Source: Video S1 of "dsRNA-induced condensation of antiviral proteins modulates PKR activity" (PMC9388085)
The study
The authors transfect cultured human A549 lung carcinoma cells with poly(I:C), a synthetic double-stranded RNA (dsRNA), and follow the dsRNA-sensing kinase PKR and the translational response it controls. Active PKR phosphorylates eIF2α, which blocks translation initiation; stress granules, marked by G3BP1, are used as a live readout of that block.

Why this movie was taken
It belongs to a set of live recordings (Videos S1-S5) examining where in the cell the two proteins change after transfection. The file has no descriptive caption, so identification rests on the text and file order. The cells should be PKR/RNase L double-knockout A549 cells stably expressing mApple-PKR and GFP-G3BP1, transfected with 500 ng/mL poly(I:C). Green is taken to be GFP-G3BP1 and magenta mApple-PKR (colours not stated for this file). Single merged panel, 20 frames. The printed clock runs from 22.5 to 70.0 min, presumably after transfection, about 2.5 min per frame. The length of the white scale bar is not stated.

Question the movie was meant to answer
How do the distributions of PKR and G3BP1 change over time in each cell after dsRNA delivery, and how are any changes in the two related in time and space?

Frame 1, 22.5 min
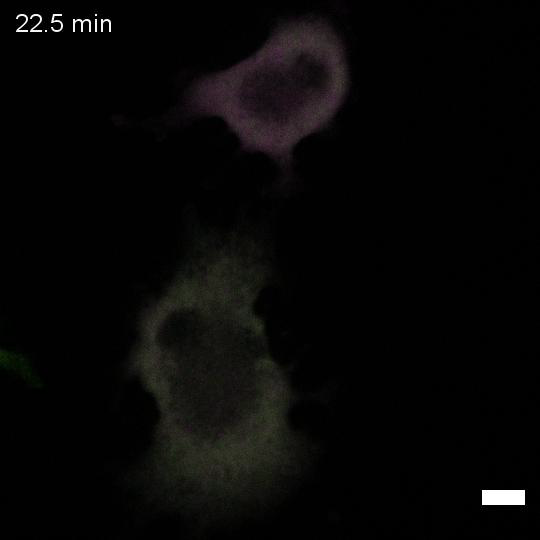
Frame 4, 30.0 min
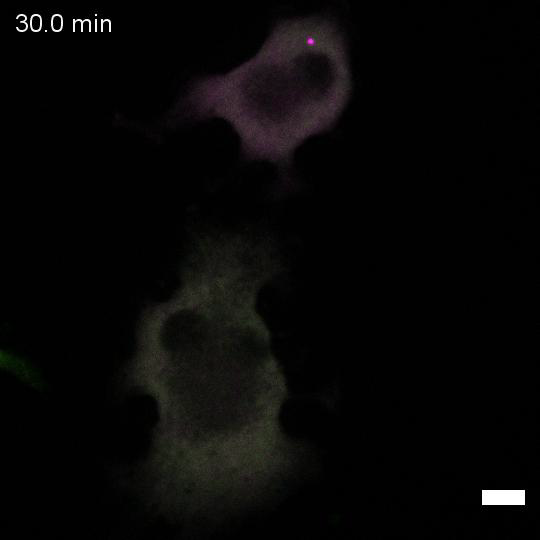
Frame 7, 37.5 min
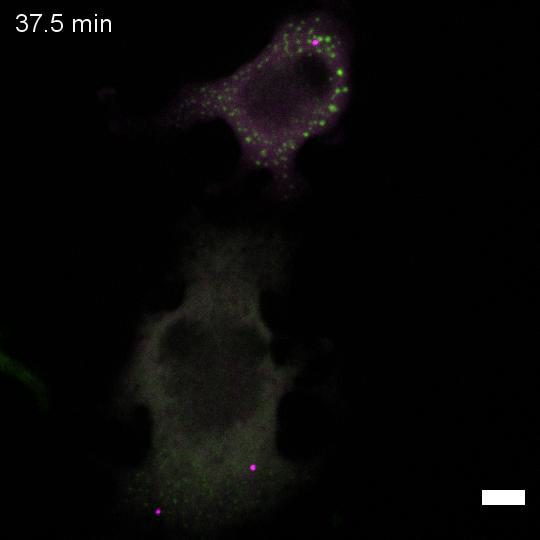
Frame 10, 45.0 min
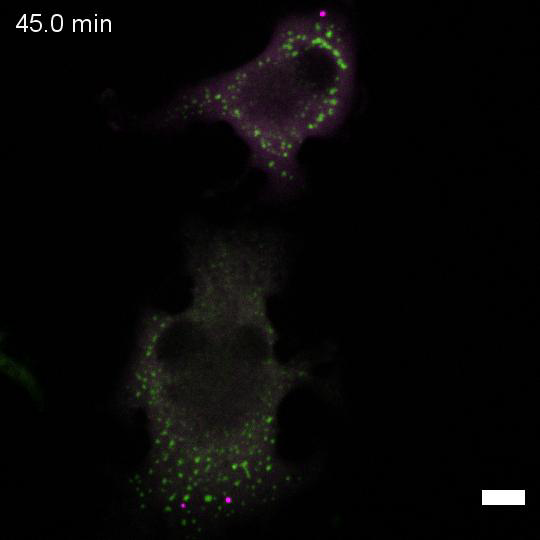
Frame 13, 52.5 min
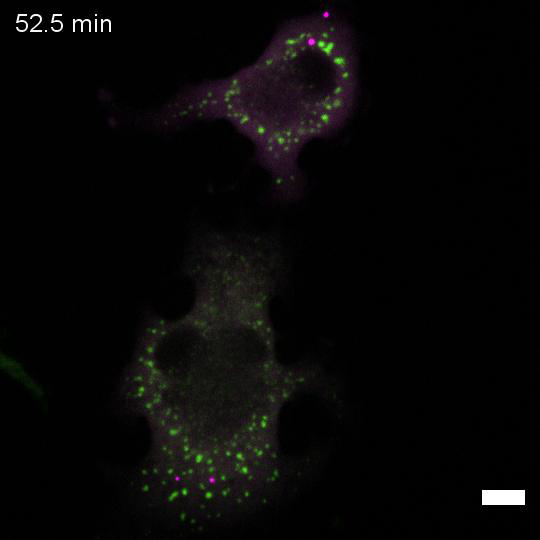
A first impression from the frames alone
Stress granules appear as a front moving away from the PKR foci, slowly in the spread cell and almost at once in the compact cell. Seen: PKR foci appear at one end of the spread cell at 35 and 37.5 min. Fine G3BP1 granules start in that end at 37.5 min, begin along the flanks at 40 min and dot the opposite end by 42.5-45 min. The compact cell, with more PKR relative to G3BP1, goes from granules near its focus at 32.5 min to granules everywhere at 35 min. Known: active PKR phosphorylates eIF2α, and phospho-eIF2α inhibits limiting eIF2B, which gives a threshold. Inference: a few PKR foci may act as a point source, with phospho-eIF2α or released active PKR spreading outward and local phosphatase setting the speed. The narrow cytoplasm beside the nuclear region could also slow the spread. A regional difference in mRNA, G3BP1 or cell thickness could give the same order without a travelling signal.

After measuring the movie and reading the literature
Stress granules spread outward from PKR foci
After double-stranded RNA enters these cells, stress granules appear first on the side of the bright PKR spot and then across the rest of the cell within minutes, in 6 of 7 filmed cells; the authors already describe this and cite this video for it.

What carries the front is untested: no movie here shows phospho-eIF2α, a uniform stress, or a change in PKR or phosphatase. What is seen is the order of events.

When double-stranded RNA enters the cytoplasm, PKR gathers in bright foci; its phosphorylation of eIF2α stalls translation and G3BP1 granules form. In the spread cell the first focus appears at 35.0 min. At 37.5 min granules sit only in that end, at 42.5 they run up the left flank, and at 45-47.5 they reach the far end; their median distance from the focus rises 50, 81, 98, 109, 117 px. In the compact cell they lie near the focus at 32.5 min (40 px) and everywhere at 35.0 (89 px). Few or no random points explain the first granules as well, except at the loosest threshold in the spread cell (0.08 of rim points).

The focus comes before granules in 7 of 7 cells, and the first granules lie on its side in 6 of 7. Sm06 fills everywhere at once. These films were picked by the authors to show nearby onset, so this is no frequency, and sm02, sm04 and sm05 do not pass the random-point test at 0.05.

The claimed contrast in speed shrinks when measured. The near-to-far delay is about 4 min over 155 px in the spread cell and 1-2 min over 100 px in the compact one, so most of it is distance and coarse sampling. The compact cell has about twice the PKR signal, but two cells of different size cannot show that PKR sets the speed. A narrow strip beside the nucleus does not slow sm05. Only sm02 stands out, with about 24 min over 90 px.

Local activation at the focus with outward diffusion fits best. A phospho-PKR-positive focus and a kinase-dead PKR cell with foci but no visible granules agree with it; data from another group that breaking up clusters raises phosphorylation pull against foci as the main source. RNA entering on one side would look the same, and a second focus does appear there.

The paper states the finding, cites these videos, offers the same diffusion explanation and the same rival, and plots granule distance over time in Fig. 5C. The closest other paper opened, PMC9086502, does not show a front in the passages read. What is left is a single slow cell. The finding is real, and already the authors' own.

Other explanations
1) Several dsRNA entry sites or unseen small foci on one side first (the authors' own caveat): a second focus does arrive in the same end at 37.5 min; not excluded, about 22%. 2) Intrinsic regional order (mRNA, thickness, G3BP1): in the spread cell local G3BP1 does not track onset (rho -0.09, distance rho 0.51, unchanged after correction) and foci sit in varied regions; but the indecisive sm02, sm05 tests and lack of a live arsenite control (Fig. 1D is fixed at 1 h) leave it open, about 10%. 3) Focus/display artefact: about 3%. 4) The two-cell speed contrast is length and sampling: largely true.

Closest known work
PMC9388085 (source; sections and Figs. 1, 4, 5 opened): same observation, movies and explanation; left over is only the front timing per cell. PMC9086502 (opened by passages; Zappa et al. 2022): PKR clusters live, eIF2α not enriched in them, phospho-eIF2α around their edge, disruption raises phosphorylation; no granule front in passages read. PMC11234502 (opened by passages; 2024 review): dRIFs correlate with PKR activation, role called mostly uncharacterized; no front. Eight searches of open titles/abstracts found no front-speed measurement.

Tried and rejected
Patch onset: distance-onset rho 0.51 spread, 0.67 sm02, 0.29 sm03, but 0.12 sm05, -0.03 compact, -0.06 sm04; patches that never form granules contaminate it and fast cells fill in one or two frames, so spots were used instead. Three-zone counts in sm04 showed no near-first delay (t50 26.7/30.6/26.9) because the threshold was too high for its dim first granules. Automatic onset frames took texture for granules in sm02-sm05; onset frames were then chosen by eye, a bias toward finding a pattern. Granule p-values in checks treat granules as independent and are not relied on. PKR level as the speed setter: sm04 shows little magenta yet fills fast, though scaling between files is unknown. My earlier 1/64 chance figure is withdrawn because the movies were selected by the authors.

